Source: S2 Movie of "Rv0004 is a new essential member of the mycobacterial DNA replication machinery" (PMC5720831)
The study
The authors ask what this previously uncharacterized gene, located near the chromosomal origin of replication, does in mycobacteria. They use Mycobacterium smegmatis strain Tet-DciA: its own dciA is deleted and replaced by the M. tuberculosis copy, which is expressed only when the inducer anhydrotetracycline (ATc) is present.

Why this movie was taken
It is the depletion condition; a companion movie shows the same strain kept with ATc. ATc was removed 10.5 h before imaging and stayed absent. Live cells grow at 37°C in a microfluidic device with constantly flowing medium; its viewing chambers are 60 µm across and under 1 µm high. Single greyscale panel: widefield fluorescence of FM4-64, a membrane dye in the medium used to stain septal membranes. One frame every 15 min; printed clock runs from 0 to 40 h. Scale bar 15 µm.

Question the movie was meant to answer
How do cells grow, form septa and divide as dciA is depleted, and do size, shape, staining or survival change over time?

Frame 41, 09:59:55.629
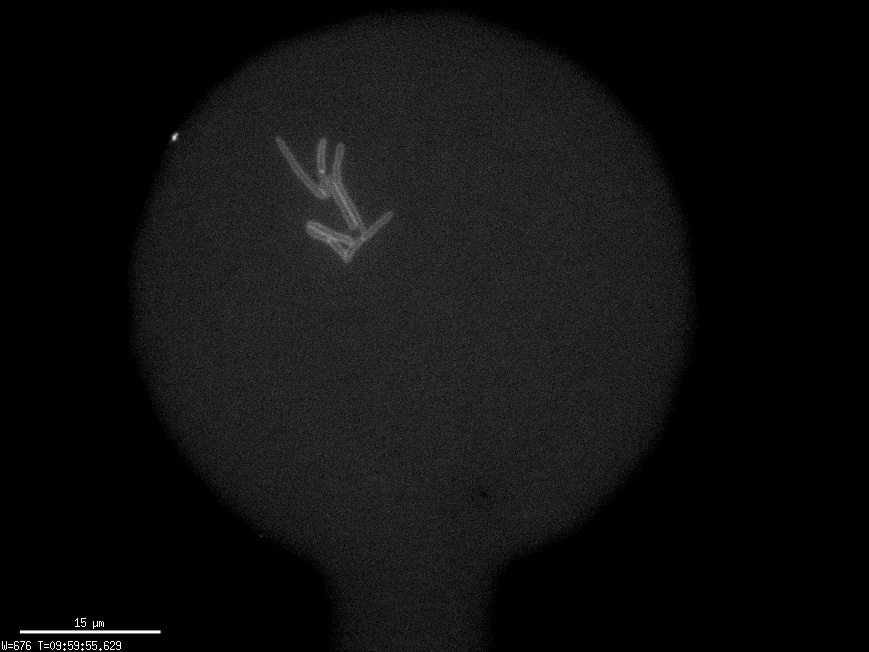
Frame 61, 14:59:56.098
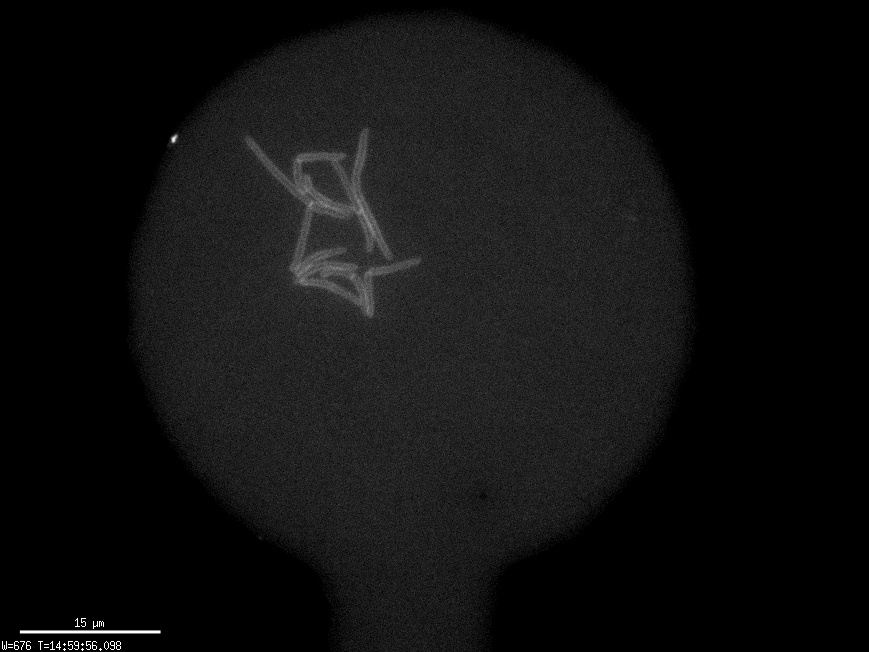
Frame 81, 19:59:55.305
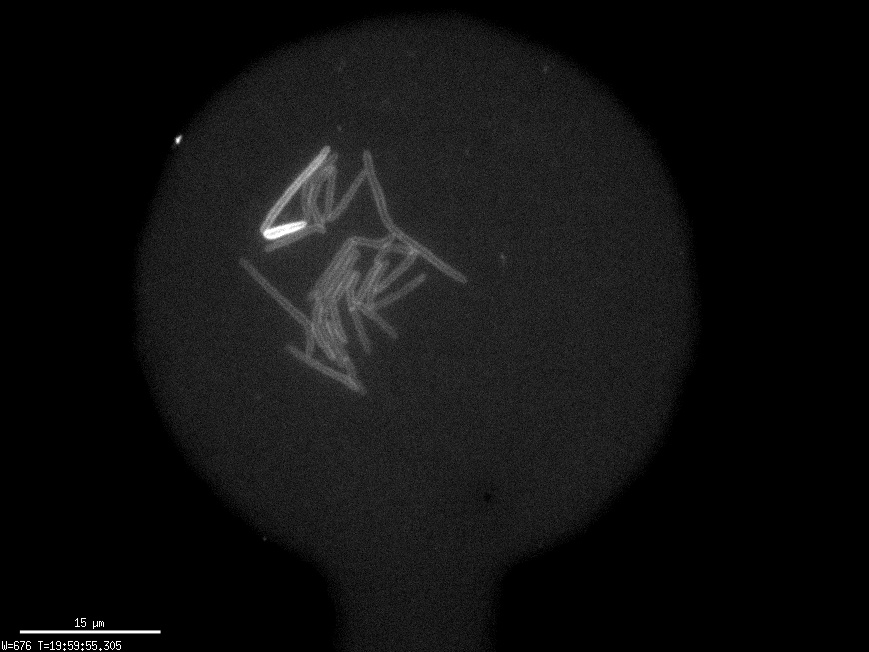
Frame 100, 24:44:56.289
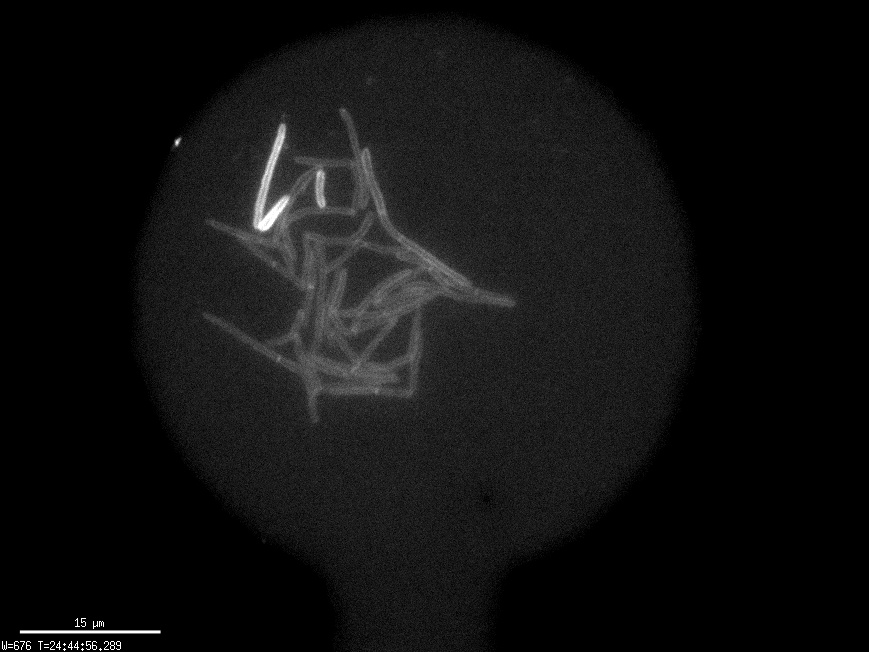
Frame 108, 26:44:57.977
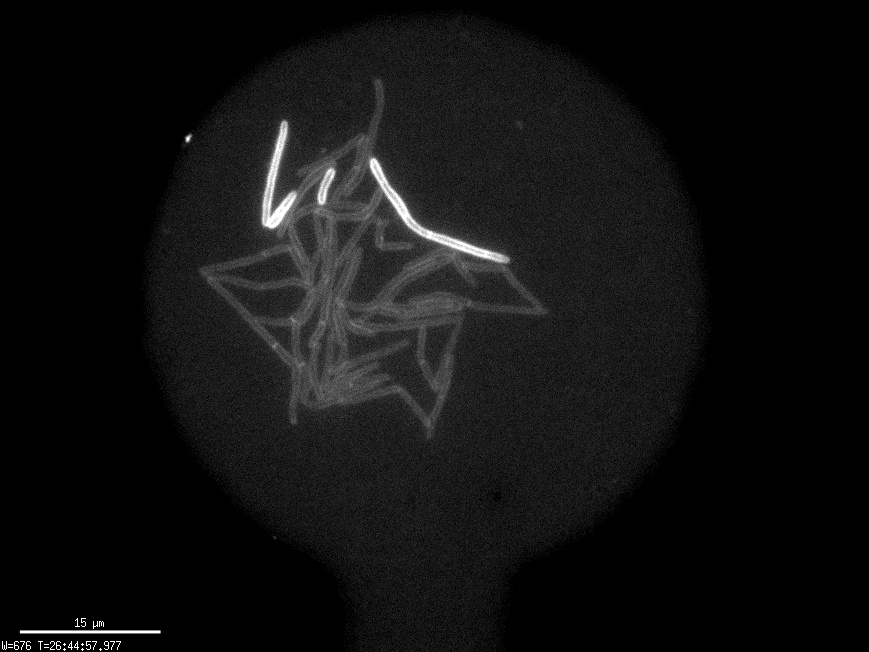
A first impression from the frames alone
The two halves of the lineage diverge early in division timing and later in failure. In the frames, both lower cells have divided and opened while an upper cell reaches about 11 µm before snapping around 8:30-9:15. By about 18 h the lower bundle holds visibly more, shorter rods, and the upper group has fewer, longer ones. The first failures (the V pair, the 4 µm rod, the 19 µm chain) all arise in the upper group, as do the later bent 9 µm and 10 µm cells. If the upper group descends mainly from one early cell, failure is inherited or lineage-correlated, not independent from cell to cell. Unequal inheritance of DciA, a damaged chromosome or old-pole material could do this (inference). Only two founders are present, and later mixing blurs ancestry.

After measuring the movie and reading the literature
Two founder families differ mostly through two cells
When this DNA-replication protein runs out, one of two founder families has fewer cells mainly because two of its five cells grew very long, and of the first seven dye-uptake events four fall in that family and three most likely in the other, so this single colony does not show that a tendency to fail is inherited.

The decisive tests, a complete family tree and further depletion chambers, could not be run: rods cross too often after about frame 85 and the paper supplies one depletion movie. What follows concerns one colony from two cells.

The first reader proposed that the upper half descends mainly from one founder, divides late, and fails first. The early timing is overstated. The upper cell A2 shows a septum at frame 24 and both lower cells at frames 24-25; A2 only opened about an hour later. The upper half is also mixed, since a daughter of lower cell B1 joins it from frames 33-34.

By founder, total length is 25.5 and 25.2 µm at frame 42, and 47.6 and 53.5 µm at frame 60, when family A has 5 cells and B has 8. A may thus lag slightly in length as well (ratio 0.84-0.95 with assumed tracing error). Its longer mean comes from two of five cells and is not significant when the 13 cells are shuffled (p=0.24). One of the two, A1, lengthened to about 19.5 µm by frame 92, gained clear cross-bands by frame 82, did not separate while followed, and brightened at frames 104-108.

Seven dye-uptake events were assigned to about frame 130: four to A and three to B. The first three are all A, which counts for the reader; the next three are placed in B. Sharing of a founder by the first three has p=0.14. Two of the B assignments are inferred, and a second back-trace of the small rod did not settle it. If that rod were A, share-based probabilities for the first four would fall to 0.012-0.041. A founder effect is therefore unsupported but not excluded.

Sisters brighten together in two of seven events, 1.5 h apart in one and in the same frame in the other; a third possible pair is about 4 h apart. The control's founder clusters also drift apart, and one of its cells brightens with no bright neighbour.

The paper already reports death with dye uptake in 9.4% of cells and division lengths up to about 20 µm, with transcript down 96% by 16 h. It does not appear to analyse families, and unequal mycobacterial sisters are well known. What remains is a description: one early undivided cell and two sister-pair deaths. Their cause, whether blocked replication, unequal protein or pole age, is untested.

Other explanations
(a) Founder-level inherited defect (unequal DciA or damaged chromosome): about 20%. For: the first three events, on separate branches (A2b, A2a, A1), and possibly the fourth. Against: 3 of 7 events placed in B, one of them (the left pair) well traced; A2a's descendants kept dividing; the length difference is not significant (p=0.24); the family was picked after the fact. Not excluded.
(b) Old-pole inheritance: about 5%. Frame 1 geometry suggests A1 kept the founder's newer pole and A2b the older one (inferred); failure on both sides argues against a simple rule. Pole age was not tracked for the other events.
(c) Local position or medium: about 5%. B1u beside A1 divided and dead cells have growing neighbours. End-to-end neighbours in the B rod V do brighten in sequence, so contact is not excluded.
(d) Artefact: about 5%. Brightening is local and the background stays at 23-33, so it is not gain or focus; some pixels saturate and crossing rods could swap identities after frame 85 or so.

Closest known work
Nearest: PMC5720831 (opened, passages): same movie; reports elongation, division-size variation and dye-uptake death. Left as new: family totals for the first 13 cells, A1's history before the 24 h analysis window, and 2 sister-pair deaths among 7 events.
PMC5871693 (opened, passages): review; sisters inherit different poles and differ in size and growth, so unequal subfamilies are expected without depletion; no dciA depletion in the passages read.
PMC6761567 (opened, passages): M. smegmatis under replication drugs cell by cell; cells still elongate under novobiocin and respond variably; drug instead of depletion, no founder analysis in the passages read.
PMC9090333 (opened, passages): E. coli lineages after loss of a resistance gene take different fates; protein level before deletion did not predict fate in the main conditions; different organism and gene.
PMC6007833 and PMC3438161 (not opened, abstract openings only): differential ParA inheritance; asymmetric growth in M. smegmatis.

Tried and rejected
Rejected: upper and lower groups as lineages (B1u is in the upper group); delayed septation of A2 (septum at frame 24). Weakened: 'growth is equal' (A is 11% shorter at frame 60); 'A cells are longer' (p=0.24); 'death is shared between sisters' (only 2 of 7 clear). Not settled: back-trace of the B small rod. Automatic skeleton totals (19.7, 35.4, 78.4 µm) fall below hand totals (22.3, 50.7, 101 µm) because touching rods merge; not used. The bright-object count merged neighbours. The 10 µm cell's intensity trace was contaminated. A label-shuffled full tree was not possible; only founder-order and 13-cell length shuffles were run.

